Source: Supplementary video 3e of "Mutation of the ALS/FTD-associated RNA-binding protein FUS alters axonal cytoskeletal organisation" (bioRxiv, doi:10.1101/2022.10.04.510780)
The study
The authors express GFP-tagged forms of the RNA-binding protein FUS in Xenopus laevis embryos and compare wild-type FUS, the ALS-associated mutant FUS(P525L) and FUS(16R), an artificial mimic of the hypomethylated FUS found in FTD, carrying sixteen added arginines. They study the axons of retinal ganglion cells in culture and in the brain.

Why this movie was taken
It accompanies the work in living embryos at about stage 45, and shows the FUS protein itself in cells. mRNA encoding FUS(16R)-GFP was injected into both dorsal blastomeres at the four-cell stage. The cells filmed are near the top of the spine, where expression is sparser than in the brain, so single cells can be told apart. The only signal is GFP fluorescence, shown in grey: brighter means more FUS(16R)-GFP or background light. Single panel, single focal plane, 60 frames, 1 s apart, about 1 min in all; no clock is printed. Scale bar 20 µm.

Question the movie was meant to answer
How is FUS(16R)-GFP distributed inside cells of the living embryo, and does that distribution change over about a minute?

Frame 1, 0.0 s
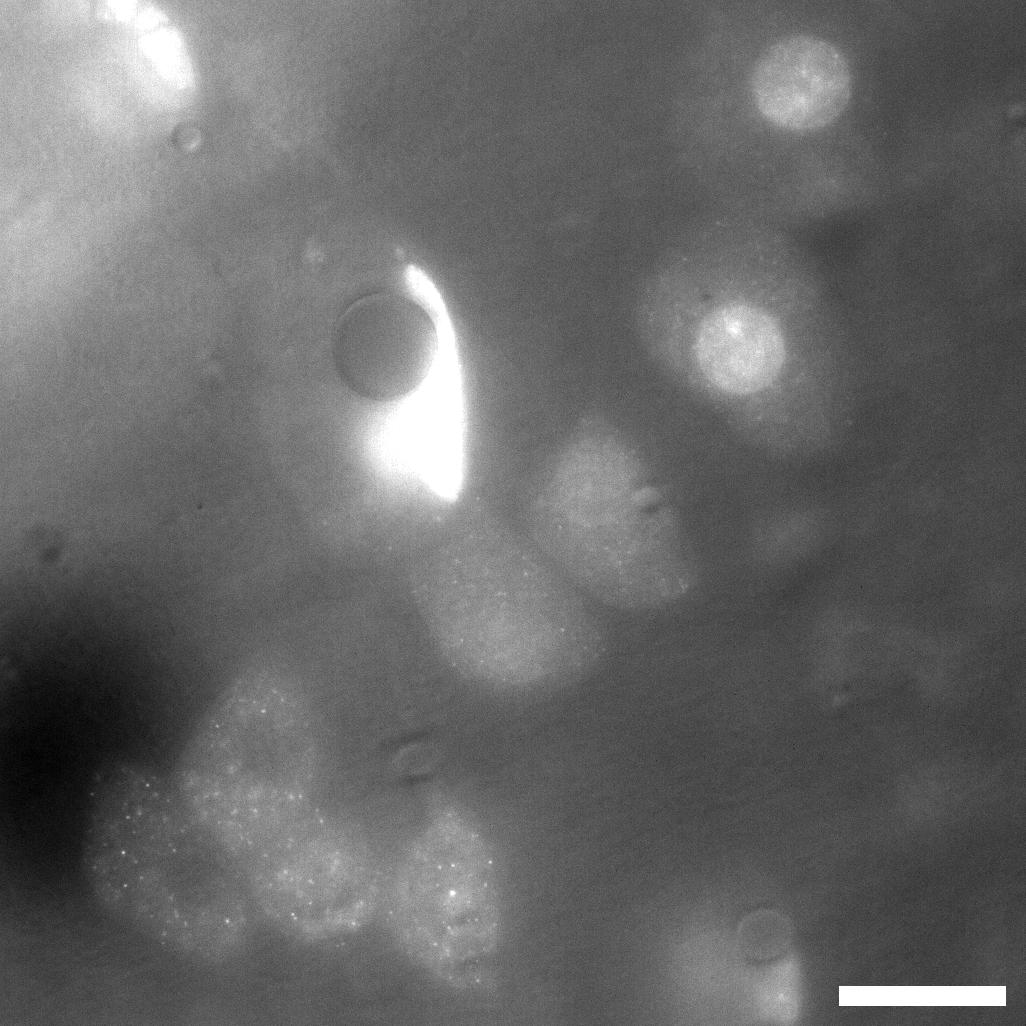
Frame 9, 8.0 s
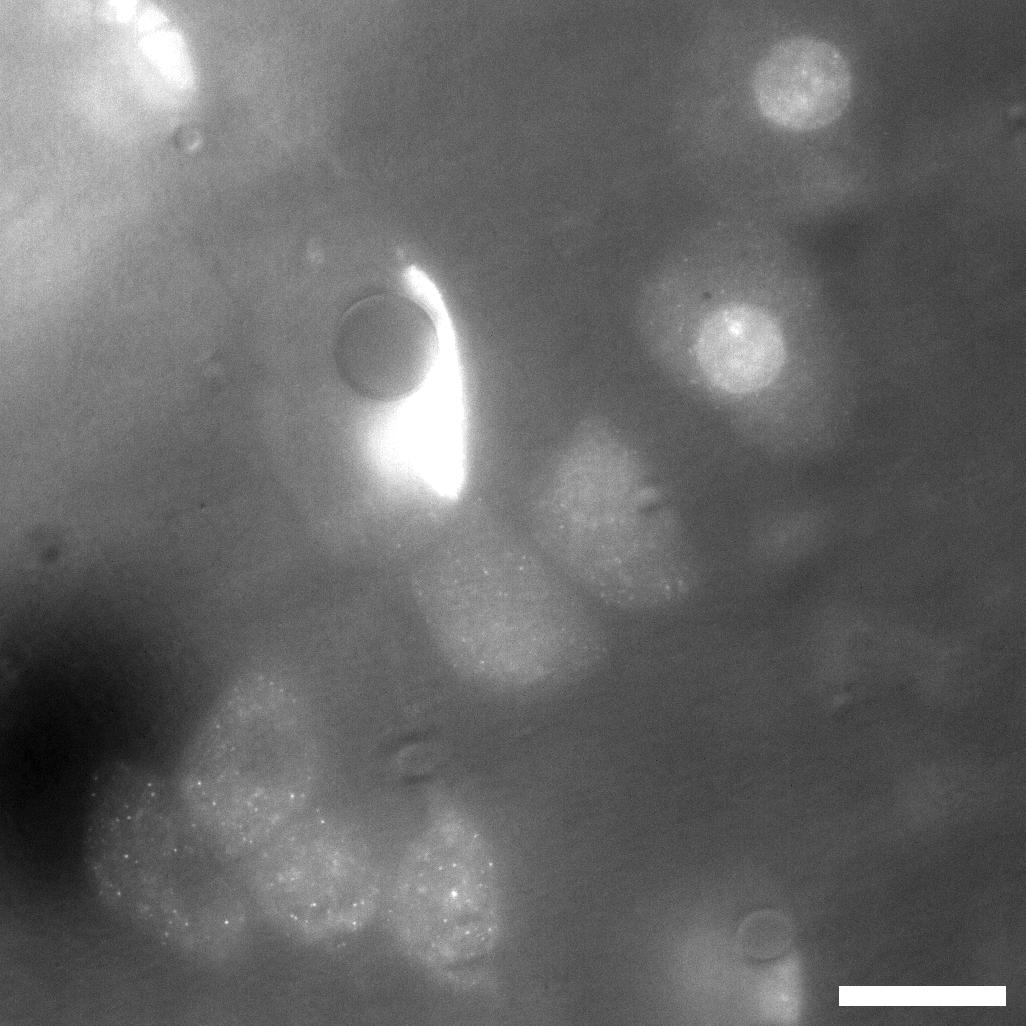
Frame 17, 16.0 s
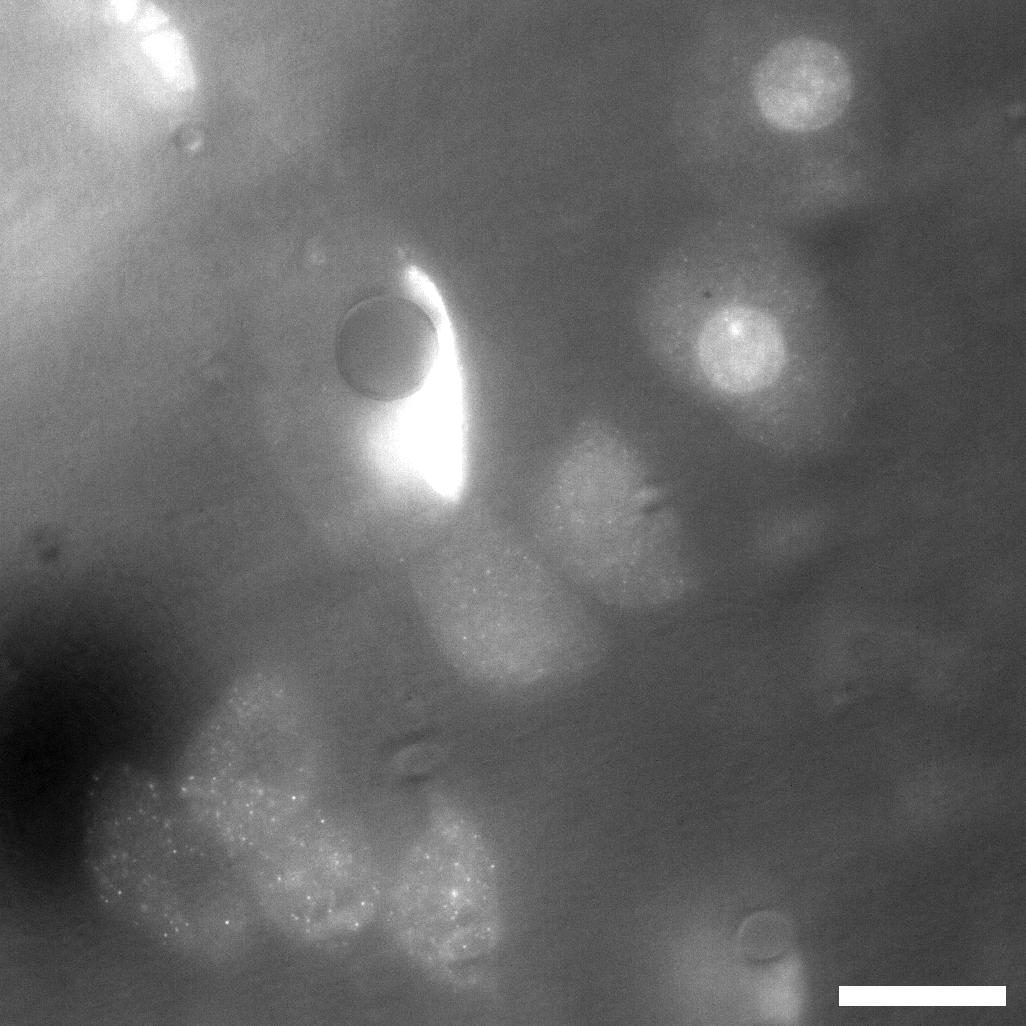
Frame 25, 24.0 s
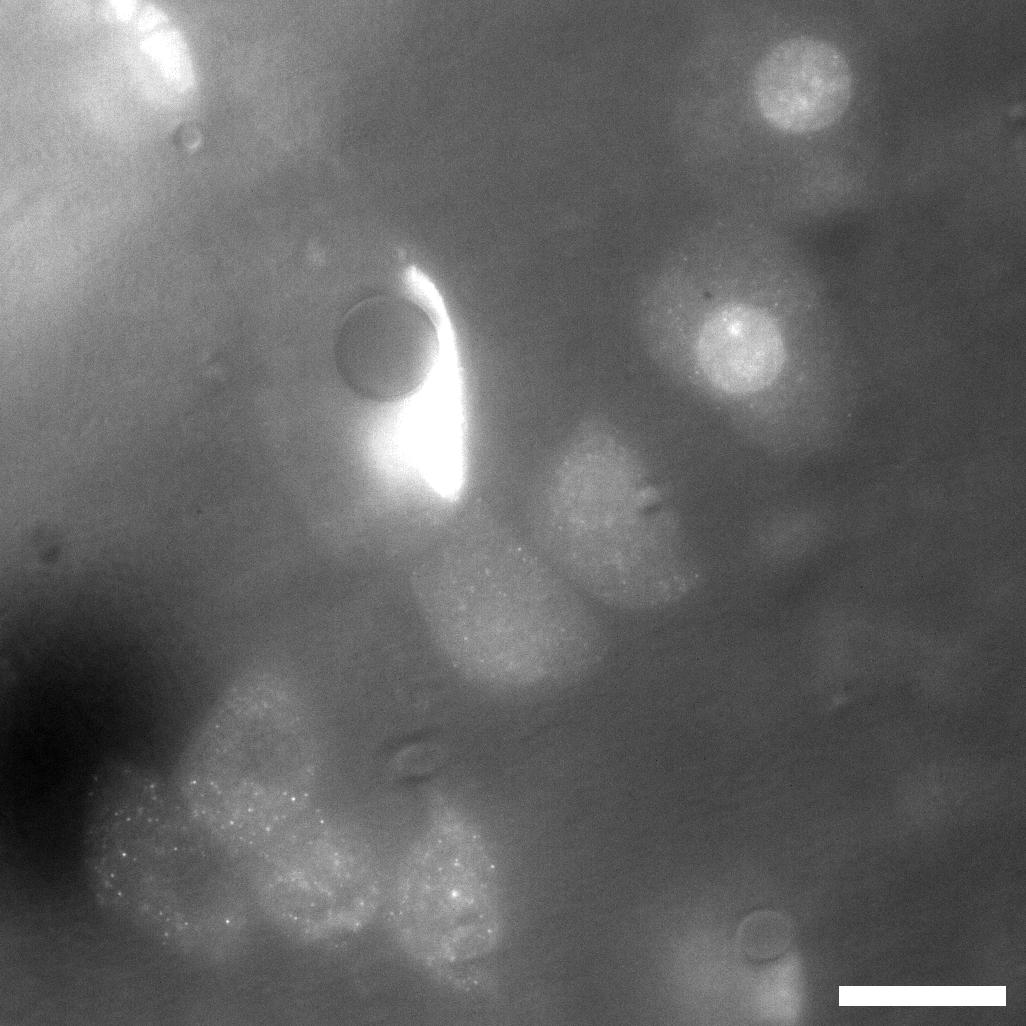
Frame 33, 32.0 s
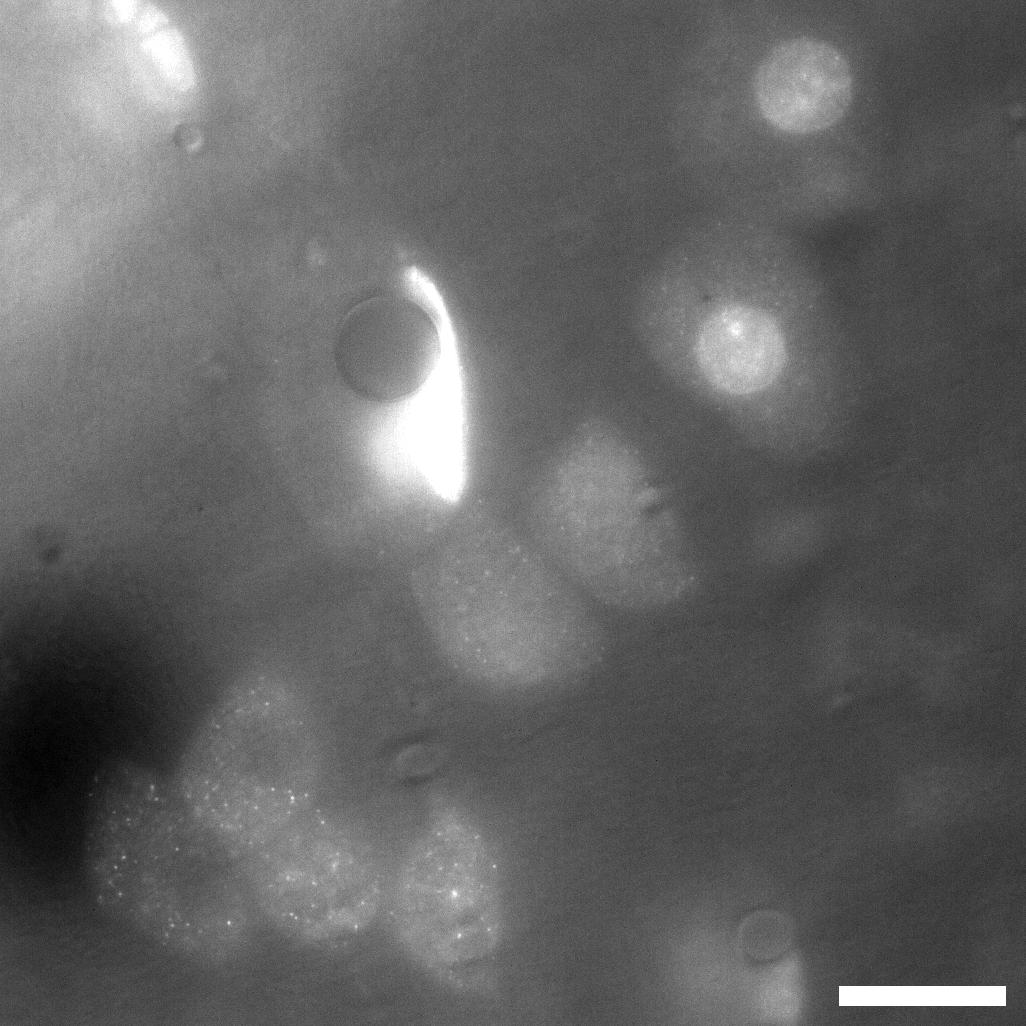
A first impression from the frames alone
FUS(16R) nuclear partitioning is graded across neighbouring cells and ordered in the tissue. Seen: two cells have strongly enriched nuclei, at least one intermediate cell has a faintly brighter round centre, and at least two clustered cells have a dim, puncta-poor centre with puncta around it. These classes follow one another across the tissue and hold for the minute. Established: transportin-1 imports FUS, and arginine methylation modulates that binding. Inference: neighbouring cells may differ in import capacity, dose, cell type, stress or cell-cycle state, and cytoplasmic assemblies may become prominent where nuclear retention is low. Depth and focus could mimic part of the gradient.

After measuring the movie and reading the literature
Nuclear FUS differs between cells; order unproven
In one optical plane of one tadpole, two cells have bright FUS(16R) nuclei and two have dim centres, but the cells do not form an ordered series across the tissue, and without a depth series or nuclear marker it cannot be told whether the dim centres are FUS-poor nuclei.

What cannot be tested comes first. This movie is one plane of one embryo with no nuclear marker, so it cannot show whether a dim centre is a nucleus, nor why cells differ. Import capacity, dose, lineage, stress and cell cycle are all untested.

What is seen: of eight labelled cells, two have bright nuclei (about five times the cytoplasm after background subtraction), two are diffuse with slightly brighter centres, and four form a cluster rich in granules. In the cluster, two have dim centres, and two have centres slightly brighter than their edges. The six measurable ratios barely change over the minute. Measured in one common geometry, the centres are 1.43 and 1.49 in the bright cells, 1.15 and 1.06 in the diffuse cells, and 0.91, 0.86, 1.08 and 1.16 in the cluster. Thus the bright and dim extremes are real image features, but half of the cluster overlaps the diffuse cells. The proposed order across the tissue is not shown.

Can the focal plane explain it? The paper's FUS(16R) depth series, 3c, gives a divided answer. For: all seven measured cells have an enriched nucleus, yet two show only puncta in the upper planes, three reach diffuse-like values in some plane, and one displays a smooth dim disc, about 8 µm wide, that is plainly not its nucleus, which lies bright beside and below it. Against: centred on the nucleus, none of the seven drops below 1.02 at any plane, and the fixed-region ratio never falls below 1.98. The two dim cells in 3e fall outside that range and resemble the four P525L cells measured in 3d, at 0.91-0.99. One of the two is compromised by a neighbouring shadow.

I therefore withdraw a pure focus explanation. An unordered, real cell-to-cell difference is about 50% likely, focal plane plus inclusions about 40%, an ordered import gradient about 5%. Granule density falls as nuclear ratio rises in six cells, but the sample is too small and selected to carry weight.

The preprint reports cytoplasmic granules only and plots no ratio; its Figure 3 and graphical abstract show nothing of these cells. The peer-reviewed version calls FUS(16R) largely nuclear with cytoplasmic granules. FUS localisation is known to vary by cell type in human tissue, although zebrafish cells showed no such dependence. What remains new is small: two dim-centred cells in one field, awaiting a depth series.

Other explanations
1. Plane of section plus inclusions, with every nucleus actually enriched: about 40%. For: 3 of 7 cells in 3c become diffuse-like, 2 of 7 punctate without outline, 1 of 7 shows a false dim 'nucleus'; 7 of 7 are enriched at their nuclear plane. Against: 0 of 7 nucleus-centred values go below 1.02 in the matched geometry. An off-centre search gave low minima in cells C and D (0.63, 0.78), which I attribute to the ring crossing the bright nucleus, not to dim nuclei.
2. Tissue-ordered gradient of import capacity, granules forming where retention is low: about 5%. For: rank correlation, n=6. Against: cluster overlaps diffuse cells; one field; granules and bright nuclei coexist in the same 3c cells. No import measurement exists.
3. Shadow, background or display scaling making the dim centres: about 5%; likely for the size of the effect in one dim cell, not for the bright nuclei.
Causes of a real difference (cell type, lineage, dose, stress, cell cycle) are all untested.
Bleaching and drift are excluded by stable ratios.

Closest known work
Nearest: PMC7616130 (opened), the peer-reviewed version. It says FUS(16R)-GFP in vivo at stage 45 is largely nuclear with cytoplasmic granules, and P525L has a large cytoplasmic fraction. Same construct and stage. Left as new: only that 2 of 8 cells in one field have dim centres; not described in the passages read. I could not view its Figure 1d.
PMC10726623 (passages): FUS-16R granules in soma, nucleus and dendrites of CA1 neurons; no spatial order in those passages.
PMC4049593 (passages): in zebrafish cells WT and R521C FUS-GFP partitioning did not depend on cell type or expression. Different construct; speaks against a simple dose or cell-type cause.
PMC2478660 (passages): endogenous FUS localisation varies by human cell type (absent from hepatocyte nuclei) and level varies within a type. Same kind of variation; fixed tissue.
PMC5927716 (passages): introduces FUS+16R and transportin-1 chaperoning; no tissue pattern in passages read.

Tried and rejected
'Mostly a focal-plane artefact' (my first conclusion, at 65%): lowered to 40% after the matched test gave 0 of 7 dim nuclei in 3c. A smaller geometry (1.7/3.6-5.0 µm) was discarded for nuclei because its ring lies inside an 11 µm nucleus: it gave 0.89 and 0.94 in two enriched 3c cells and only 1.12-1.13 in the two bright 3e nuclei. Punctum width as a focus meter: FWHM 0.41-0.60 µm in all fitted cells, so it does not separate the groups and cannot say whether a nucleus is in plane. The fixed disc measurement on the 3c hole was 0.91-0.95 against its full ring, but 0.63-0.68 or 1.29-1.67 depending on the side used. Puncta correlation: n=6, not used as evidence.

